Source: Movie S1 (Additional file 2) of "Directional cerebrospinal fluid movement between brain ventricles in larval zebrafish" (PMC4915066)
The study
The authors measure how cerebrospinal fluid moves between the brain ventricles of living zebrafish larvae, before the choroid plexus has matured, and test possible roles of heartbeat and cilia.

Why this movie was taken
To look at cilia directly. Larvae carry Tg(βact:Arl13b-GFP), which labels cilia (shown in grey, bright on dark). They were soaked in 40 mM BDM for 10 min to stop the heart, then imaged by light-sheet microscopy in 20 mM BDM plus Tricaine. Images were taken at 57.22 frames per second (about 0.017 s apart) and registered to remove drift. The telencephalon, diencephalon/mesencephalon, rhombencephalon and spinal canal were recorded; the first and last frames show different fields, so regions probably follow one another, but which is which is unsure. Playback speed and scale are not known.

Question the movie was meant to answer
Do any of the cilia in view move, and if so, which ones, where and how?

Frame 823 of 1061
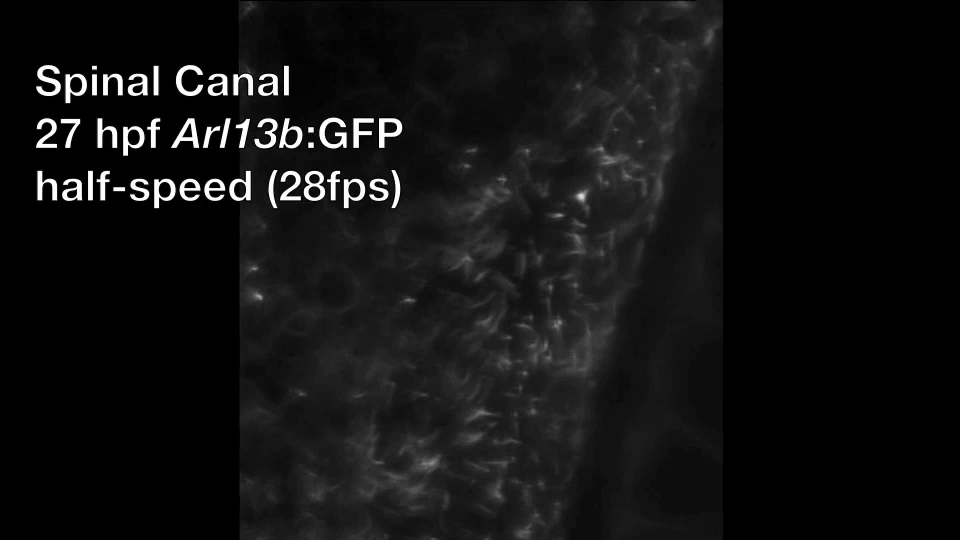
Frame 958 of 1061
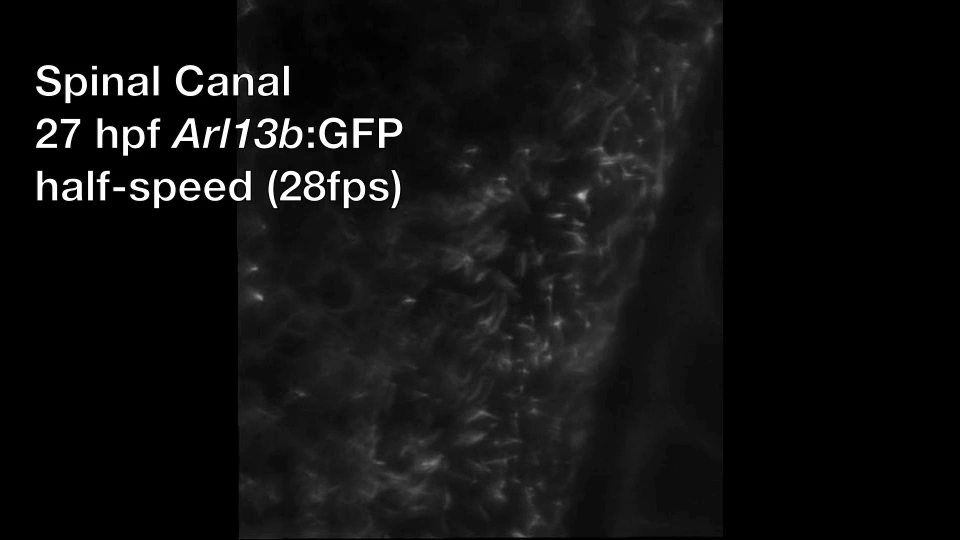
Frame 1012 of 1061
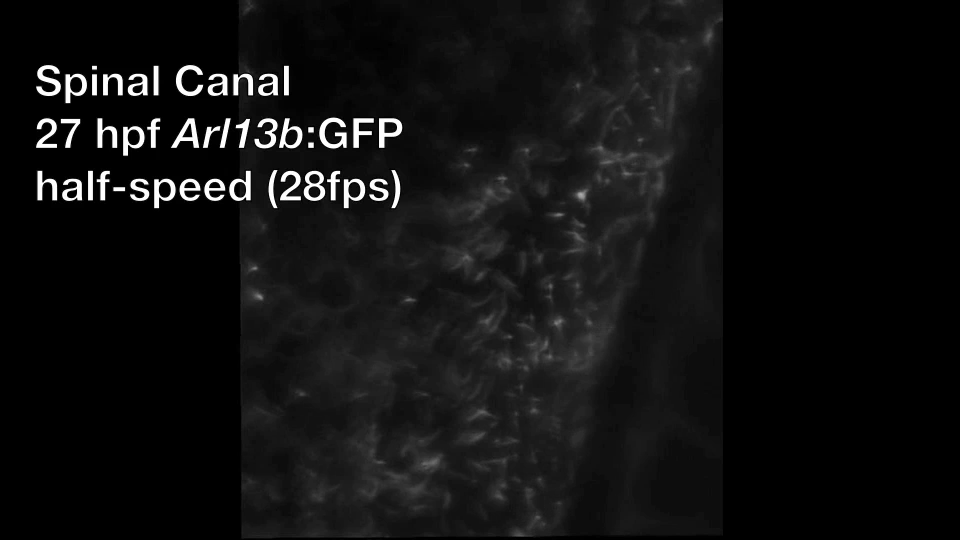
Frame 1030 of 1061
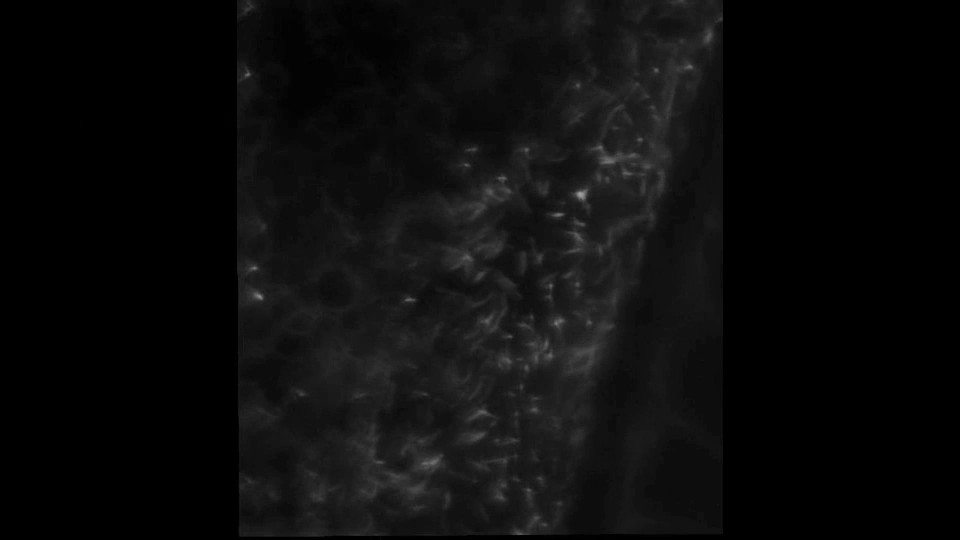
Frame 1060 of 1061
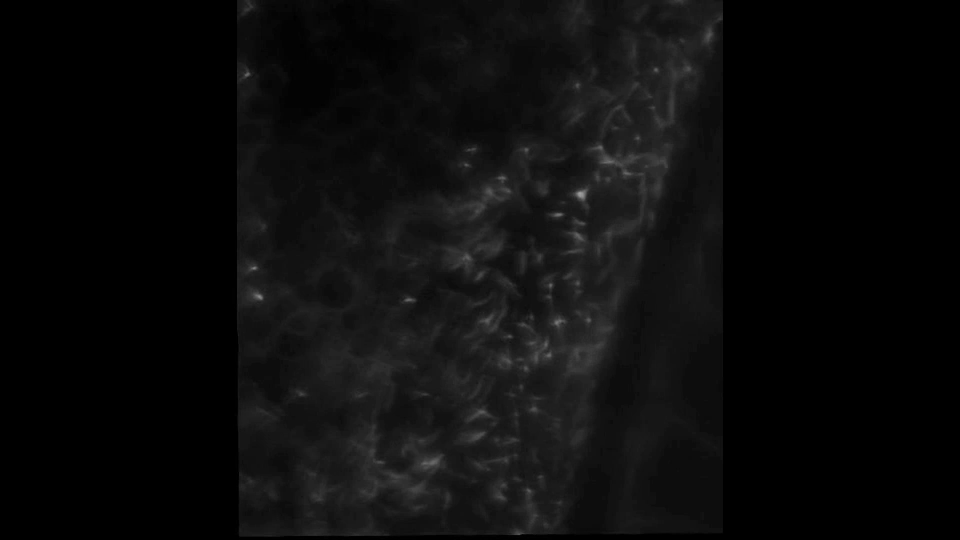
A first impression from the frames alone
Rapidly bending cilia form a strip beside densely packed cilia that stay still. Seen: long strands joined to the edge switch between slanted, arched and stepped-S shapes in successive frames. The bright spot and short bars next to them keep their place, so tissue motion does not explain it. The three brain fields in the same movie show nothing comparable. Established: dynein-driven bending does not need the heartbeat, and motile cilia are reported ventrally in the central canal. Inference: at 27 hpf the motile and immotile ciliary programmes are already sharply divided in space within the cord, and clear motility may appear there before the ventricles.

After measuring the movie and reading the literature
Beating cilia line one spinal canal edge
In one 27-hour-old zebrafish embryo, cilia along most of one edge of the spinal canal reshape rapidly while the dense cilia beside them hold their shape, which the source paper already shows and later papers explain.

What cannot be settled comes first: there is no marker for the ventral side, no dynein mutant, no untreated larva, and the frames are too sparse for a beat frequency. Everything below is one field of one larva.

Cilia along one edge of the spinal canal field reshape rapidly, and those beside them do not. Between frames 1001 and 1031, strands switch between slanted, arched and stepped outlines while a bright triangular spot keeps its place. On an unbiased grid, I asked how much change remains after small shifts, brightness and blur are fitted. Within 50 pixels of the edge, 18 of 27 windows exceed 0.2 of local contrast and 15 exceed 0.3; farther in, 0 of 37 exceed even 0.13. Brightness does not explain it: at matched brightness the strip varies three to five times more.

Several results cut the other way. Nine of 27 strip windows do not pass, and the strip weakens towards its lower end. Variation falls off gradually over tens of pixels. Brain fields are not silent: raw variance there is similar at the extremes, and 53 of 167 brain windows exceed 0.2, 14 of them 0.3. Low contrast inflates this ratio. All 14 lie in dim membranes below the rhombencephalic ciliary row, and along the row 0 of 26 exceed 0.2; the rods there hold their shape. The test also flags a hazy 51 hpf telencephalon, but finds strong motion in the 51 hpf diencephalon (12 of 27) and spinal canal (10 of 37) and none in the rhombencephalon (0 of 25).

The best explanation is ordinary motile cilia on the ventral wall of the central canal. The ventral side is inferred from notochord-like cells across the gap. Dynein-driven beating is established knowledge, not tested here.

The source paper already reports this: a subset of spinal cilia beat at 27 hpf and brain cilia do not, with frequencies plotted and an overlay showing a moving strip beside still cilia. Independent work in the same line places most motility ventrally at 24 hpf. At 30 hpf ventral motile cilia outnumber dorsal ones 1406 to 298, and brain cilia are mostly non-motile.

The reader's inference of sharply divided motile and immotile programmes is not supported: the edge is graded, dorsal cilia can beat, and still cilia may be out of the canal or drugged. Motility in the cord before the brain is correct but published. The finding is real, known and of low interest.

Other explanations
1. Drift or registration jitter: near 0.01. In four chosen strip windows shift, gain and blur explain 17-55% of variance, and deep windows shift at most 0.11 px (SD). Sub-pixel jitter is, however, the best account of most of the raw brain variance.
2. Compression or display artefact: about 0.01 for the strip. It does explain high ratios in dim rhombencephalic membranes.
3. Passive strands moved by fluid or by a few beating neighbours: about 0.07 for part of the strip. Separate patches have different apparent frequencies, which favours independent beating, but those frequencies may be aliased.
4. Another motile-cilia tissue such as pronephric duct: about 0.05; the label says spinal canal and Fig. 5e seems to show this field, but there is no marker.
5. 'Still' cilia are motile ones stopped by BDM/Tricaine, or lie outside the canal: about 0.1 for some; not testable here, though cilia beside them move in the same bath.

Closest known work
PMC4915066 (source; passages and Fig. 5 opened): same data and same cord-versus-brain conclusion; the strip is drawn but not named.
PMC6143598 (Sternberg 2018; passages opened): nearest independent result; same line at 24 hpf, motility greatest in the ventral central canal, citing earlier work for it.
PMC6989091 (Thouvenin 2020; passages opened): same line at 30 hpf, 1406 ventral v 298 dorsal motile cilia; ventral median 38.1 Hz, 5.8 um; brain cilia mostly non-motile. Differs: dorsal cilia also move, so the division is one of density.
PMC5717339 (Foxj1a; search opening only): lead only.
Left as new: only the width of the strip in pixels in one field, which is not a biological finding.

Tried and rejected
A polynomial edge fit missed the edge; a straight hand-set line replaced it. Variance alone as a motility measure: rejected, since sharp brain rods give high variance from jitter. The residual/contrast ratio alone: also insufficient, since it flags dim, noisy windows, so absolute residual and location were added. My first brain comparison used 12 hand-picked windows (0.07-0.18); the full grid gives higher values (maximum 0.41) and replaces it. Beat frequency from the movie: rejected as possibly aliased. Short text-free stretches drift during fades and were not used. In a check the printed label 'resid>2' is wrong: the code used 1.5.

